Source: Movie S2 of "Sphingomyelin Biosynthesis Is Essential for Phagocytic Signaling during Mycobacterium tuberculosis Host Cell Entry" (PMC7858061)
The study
The authors ask whether making sphingolipids, a class of membrane lipids, matters for how phagocytic cells take up Mycobacterium tuberculosis and other particles. They compare normal cells with cells whose sphingolipid synthesis is blocked by drugs or by gene knockout.

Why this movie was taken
Mycobacteria often clump, which makes close imaging difficult, so the authors also used zymosan A particles (yeast-derived, pathogen-mimicking, bound by the receptor dectin-1). Two panels show live mouse RAW264.7 macrophages: wild type (left, 'WT') and Sptlc2 knockout (right, 'Sptlc2'), which lack a subunit of the enzyme for the first step of sphingolipid synthesis. Red is LifeAct-mKate, a reporter of filamentous actin (F-actin); green is the zymosan particles. Time-lapse confocal images, one every 15 s, with a printed clock running from 0 to 435 s. Scale bar 5 µm.

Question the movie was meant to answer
How does F-actin behave where the cells contact particles, what happens to those particles, and does either differ between wild-type and Sptlc2 knockout cells?

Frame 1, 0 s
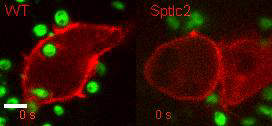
Macrophages clear yeast-like particles by phagocytosis. Dectin-1 binds β-glucan on zymosan; in related RAW macrophages its cups gather Vav1, an activator of Rho-family GTPases, with F-actin, while the need for Syk in macrophage uptake is disputed (PMC3694848, PMC12273632). Actin pushes the membrane up around the particle as a cup, then must disassemble as the cup closes and the phagosome moves inward. Sphingolipids, concentrated in the outer leaflet of the plasma membrane, could influence receptor organisation, signalling or membrane bending. Without Sptlc2, the cell cannot make them by its own first step, so the comparison asks whether binding still leads to a productive cup.

The wild-type macrophage already appears to be engaged. LifeAct marks an F-actin cortex that thickens unevenly, including along stretches beside bound zymosan. Two particles lie within its outline: the rounder one has only patchy actin beside it, as expected of a phagosome that has shed its coat, although one optical section cannot exclude a particle above or below the cell.

The central knockout cell is rounder, with a thin, fairly even cortex and no particle inside. Its F-actin concentrates in a small peak facing nearby, slightly out-of-focus zymosan, possibly an early contact response. Another particle sits near its junction with a neighbour. A single frame cannot show whether these differences reflect genotype or timing.

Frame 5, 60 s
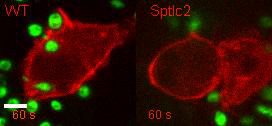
The wild-type macrophage is building a phagocytic cup. Around the particle at its upper edge, F-actin rises from the cortex by about 30 s and by 60 s forms an arm along one flank, roughly as tall as the particle, with a smaller patch at the base of the other. Dectin-1 signalling probably drives branched polymerisation here, pushing membrane forward as new receptors engage. The cup is still open. On the opposite side, the thick actin beside a blurred particle thins as the edge straightens and that particle leaves the focal plane, so its fate is unknown. The two particles within the outline stay there without gaining a strong actin coat, which fits earlier uptake.

The knockout cell also responds at its contact: its actin peak broadens into a cap by 30–45 s, then narrows by 60 s without extending arms. Local actin assembly therefore does occur without Sptlc2, but here it has not become a cup. The particle's poor focus could hide arms outside this section. Away from this contact and from its neighbour, the same cell roughly doubles its cortical F-actin in a crescent at 45 s, still partly present at 60 s, so it also remodels actin where no particle is visible.

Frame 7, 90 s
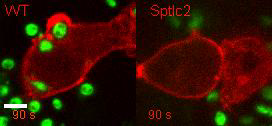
The wild-type macrophage is sealing its cup. By 75 s the tall actin arm curves over the particle while the shorter arm thickens, and by 90 s a dense F-actin cap bridges the outer side as the particle shifts inward, toward the cell body. Actin is now strongest on that outer side and weak at the base, fitting polymerisation at the advancing rim with disassembly behind it. Actomyosin contraction probably helps draw the rim closed and push the particle in, though one section cannot prove membrane fusion. The cell also spreads a broad protrusion away from this cup, with F-actin beside a zymosan particle just entering view at its far end.

The knockout cell keeps only a small actin peak beneath its blurred particle. Elsewhere it builds an F-actin-rich protrusion by 75 s, which lengthens by 90 s and draws the cell into a teardrop. No particle is visible there, so its trigger is unknown, but this cell can evidently assemble actin vigorously; what is missing so far is a cup at this contact.

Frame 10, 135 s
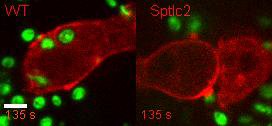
The wild-type macrophage completes this uptake and dismantles the cup's actin. The dense F-actin cap is still thick at 105 s, thins to a narrow arch by 120 s, and by 135 s is only a flattened cortex, with the particle inside the outline and almost bare of LifeAct. Roughly 45 s thus separates cap from uncoated phagosome. From other work, loss of PI(4,5)P2 and Rho-family GTPase inactivation stop polymerisation while filaments are severed, freeing the phagosome to move inward; probably the same happens here. The smoothed edge supports closure, though membrane scission itself is not resolved. At the far protrusion, F-actin now overlaps a particle, perhaps a new engagement.

The knockout cell loses the bright protrusion tip as that end extends out of view. Its small actin peak persists under the upper particle without enclosing it. By 135 s, however, dense F-actin appears where it meets the particle near its neighbour, so it can mount a strong contact response; whether a cup follows is open.

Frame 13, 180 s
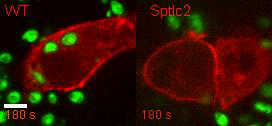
The wild-type macrophage now holds its engulfed particles without rebuilding a cup-like coat around them. The particle taken up last has almost no LifeAct rim through 165 s; by 180 s a faint rim returns, far weaker than the former cap, while its neighbour stays bare on the side facing the cell interior. The cup's actin was therefore transient, though the new phagosome may still recruit a little. The cortex facing an outside particle stays thick but sends out no arms, so F-actin near a particle does not by itself mean uptake. At the far protrusion, F-actin overlaps a particle through 165 s; by 180 s particles lie just outside an F-actin-rich edge, so if it is one of these it has not been enclosed.

The knockout cell has pulled in its protrusion and rounded up. The dense F-actin at the junction particle lasts through 150 s, mostly disperses by 165 s and is gone by 180 s, leaving a dim particle at the cell's edge. That could be a failed cup, or uptake or displacement out of this section; which neighbour made the actin is also unclear. At the upper contact, the persistent peak widens by 180 s into a flat, ragged cap beneath the particle, probably renewed polymerisation, but still without enclosing arms.

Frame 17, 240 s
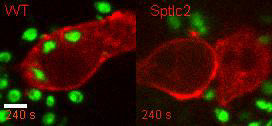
The knockout cell's junction contact now looks unproductive. The particle that was dim at its edge sharpens by 195 s and by 210 s sits outside in the cleft between the two cells, where it remains. If it is the same particle, the earlier F-actin burst did not internalise it. At the upper contact, F-actin broadens into a slanted plaque at 195 s, then collapses to a small knob by 225 s, again without arms. A second, smaller particle becomes distinct at the knob's flank by 225 s, so this site holds at least two targets. Initiation recurs, but polymerisation is probably not sustained or guided around either. At 195 s the cortex also thickens on the side away from the neighbour, where a new protrusion emerges by 210 s. The F-actin crescent that forms beside the cleft at 240 s could likewise precede outgrowth, or reflect contraction; it does not wrap the cleft particle.

The wild-type macrophage keeps its three particles inside. The newest carries only a faint, patchy LifeAct rim at 195–240 s, much weaker than its cup, and its outline becomes more oblong, probably because it turns or tilts. The cortex thins beside the outside particles, while F-actin concentrates in the far extension, near a particle still outside, as the cell narrows behind it.

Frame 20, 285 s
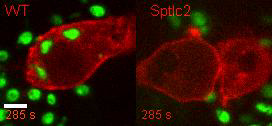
The knockout cell again concentrates actin at its upper contact without building a cup. From 255 to 285 s the small F-actin knob roughly doubles in area into a thick plug, and the cell body tapers up toward it, so the contact probably bears tension and adhesion holds. Yet no arms flank the blurred main particle in this section, and the smaller particle rides on the plug's side, still largely free of F-actin. This supports repeated actin initiation without organised extension around the particles. Meanwhile the F-actin crescent near the cleft narrows to a spike at the same site at 255–270 s that is gone by 285 s. That sequence fits a brief protrusive burst better than a lasting contractile rear. As a gap opens between the two cells, the cell's corner reaches the cleft particle, but the cortex there stays thin.

The wild-type macrophage retains its three particles without new cup-like coats. Its pointed rear rounds up and draws in, and the dense F-actin in its far extension disperses, leaving the nearby particle outside. Another particle touches its lower edge by 270 s, but no cup forms.

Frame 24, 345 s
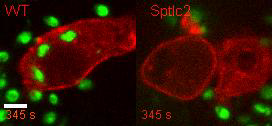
The knockout macrophage now pushes actin beyond its stalled upper contact. From 315 s, F-actin grows out of the dense plug, and by 330 s it forms an arm along one flank of the blurred main particle, which reaches higher by 345 s. Extension is therefore possible without Sptlc2, but here it is late and lopsided: the opposite flank lacks a matching arm in this section, and the main particle stays outside. On the plug's other side, F-actin begins to overlap the smaller particle by 345 s. Poorly coordinated rim advance would fit, but two targets sharing one patch of actin could also distort the cup, and a late, otherwise ordinary cup is still possible. The cell body meanwhile rounds up and loses its taper toward the contact, suggesting less pull there. Its neighbour builds a dense F-actin patch along the edge facing the gap at 300–315 s, gone by 330 s, while the cleft particle remains outside.

The wild-type macrophage keeps its three particles without cup-like actin coats. It spreads its particle-rich end outward, partly overlapping a particle at the lower edge, and its upper cortex thickens beneath another coming into focus, but neither gains a clear cup.

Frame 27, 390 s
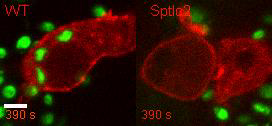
The knockout macrophage lengthens its actin arm at the upper contact but does not close around the main particle. The arm keeps extending until 375–390 s, when F-actin from plug to tip spans about 6 µm, longer than the particle is wide, so one-sided extension itself is not lacking. The plug also spreads along the particle's base, making an open, L-shaped cup without a matching second arm in this section. The base reaches over the smaller particle, which overlaps strongly with F-actin from 360 s: this may be a separate engagement, though being above or below the actin could look the same. The slow, lopsided advance contrasts with the wild-type cup, which went from arm to cap in about 30 s. At the cleft particle, the same cell thickens its cortex at 360 s, but the patch shrinks by 375 s and is gone by 390 s: another abortive response, if contact triggered it. Its neighbour concentrates F-actin at the cell-cell gap, away from any visible particle.

The wild-type macrophage keeps its three particles without cup-like coats and opens new contacts. Its margin overlaps the particle at its lower edge most at 375 s. By 390 s its expanding upper edge raises F-actin spikes against another, and a small focus overlaps a third on the opposite side. These are probably early engagements, not yet cups. The actin in its far extension disperses.

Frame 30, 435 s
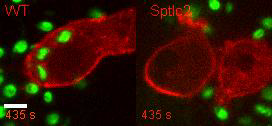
The knockout macrophage ends the movie with actin still active at its upper contact and the main particle still outside. The flank arm shortens, and by 420–435 s its F-actin spreads into a wide, ragged band beneath the particle, so the open cup loses height rather than closing. F-actin also withdraws partly from the smaller particle, which reappears at the band's end: no stable enclosure is seen there either. The main particle now lies about 2 µm farther from the cell body than at 255 s, so actin has perhaps pushed it outward instead of surrounding it. The cell tapers toward the contact again, suggesting renewed pull, while a cortical F-actin crescent appears on the opposite side at 435 s. Earlier crescents at 45, 195 and 240 s each preceded local outgrowth, so this one need not mean contraction. The neighbour's patch at the gap vanishes by 405 s, and the cleft particle stays out.

The wild-type macrophage closes no new cup. Its spikes flatten by 420 s, but a small, dense F-actin patch re-forms beside the same particle at 435 s; the opposite focus fades, and the lower particle re-emerges outside the margin. Unproductive and recurring contacts therefore occur in both genotypes. What differs here is that the wild-type cell completed one cup and kept three particles inside without cup-like coats. That fits sphingolipids supporting coordinated cup closure, but one cell per genotype cannot establish it.

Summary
Macrophages take up zymosan by turning receptor contact into a temporary actin cup. From other work, actin polymerisation pushes membrane around the particle, and Rac and Cdc42 must then be switched off so actin clears and large particles can be internalised (PMC4634337).

The wild-type cell completed one such cycle. F-actin rose beside its upper particle by 30 s, formed a tall arm by 60 s and capped the particle at 90 s. The cap thinned by 120 s, and by 135 s the particle lay inside almost bare of LifeAct. From 180 s it regained only a faint, patchy rim. It and two particles already within the outline at 0 s stayed inside to 435 s without a cup-like coat. Later contacts, including spikes at 390 s and a patch that re-formed at 435 s, produced no visible uptake.

The knockout cell assembled actin repeatedly at its upper contact: a cap at 30–45 s, a plaque at 195 s, a plug by 285 s, one arm by 330 s that lengthened to 375–390 s, and a ragged band at 435 s. The main particle never became enclosed in this section. A smaller particle beside it, distinct from 225 s, overlapped F-actin strongly at 360–405 s, then partly reappeared. A burst beside the junction particle at 135–150 s also ended without visible uptake.

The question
The movie answers partly. F-actin gathers at particle contacts in both genotypes. In the wild-type cell it becomes a closing cup, then largely clears once the particle is inside (30–135 s; the 90 s cap and the 135 s particle show this best). In the knockout cell it persists or recurs, and even builds a long arm, but no particle is clearly internalised (240, 375 and 435 s). This fits sphingolipids supporting coordinated cup closure. It cannot exclude weaker binding or signalling: Sptlc2-deficient dendritic cells bound less zymosan, displayed less dectin-1 and rarely completed cups (PMC4592247). Wild-type contacts also failed, the knockout's main particle was out of focus, and only one main cell per genotype is followed, so the movie cannot establish cause or frequency.

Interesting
1. The knockout's stalled contact strengthens and weakens repeatedly (30–45, 195, 285–390 s). Receptor signalling may keep restarting polymerisation, or actin may fail to be switched off: blocking PI3K in macrophages gives shallow cups with persistent actin (PMC4634337). The recurrence is fairly certain, its cause is not, and one wild-type contact also recurred (390, 435 s). Imaging active Rac/Cdc42, PI(4,5)P2, PI(3,4,5)P3 and F-actin together in three dimensions would test this.

2. The wild-type cup also begins lopsided, one arm leading at 60 s, yet closes by about 90–105 s, whereas the knockout's arm reaches past the main particle without a visible partner. Coordination of the rim may matter more than the ability to extend. In a companion movie with a PI(4,5)P2 reporter, a knockout cell's arm curls slowly round a particle from about 345 to 510 s, while a wild-type cup goes from open at 210 s to surrounding its particle by about 300 s. That knockout cell already has a particle within its outline. Slow, inefficient closure may therefore fit better than an absolute block. I am moderately confident, given single sections. Volumetric imaging of rim speed, with and without added sphingolipids, would test it.

3. Crescents of cortical F-actin appear in the knockout at 45, 195 and 240 s, and local outgrowth follows within about 15–30 s each time: protrusions at 75 and 210 s, a spike at 255 s. They may mark competing actin-rich protrusions rather than contraction, drawing resources away from the stalled contact. The sequence is fairly clear, the competition speculative. Imaging Arp2/3 and myosin II together, with inhibition of each, would separate these.

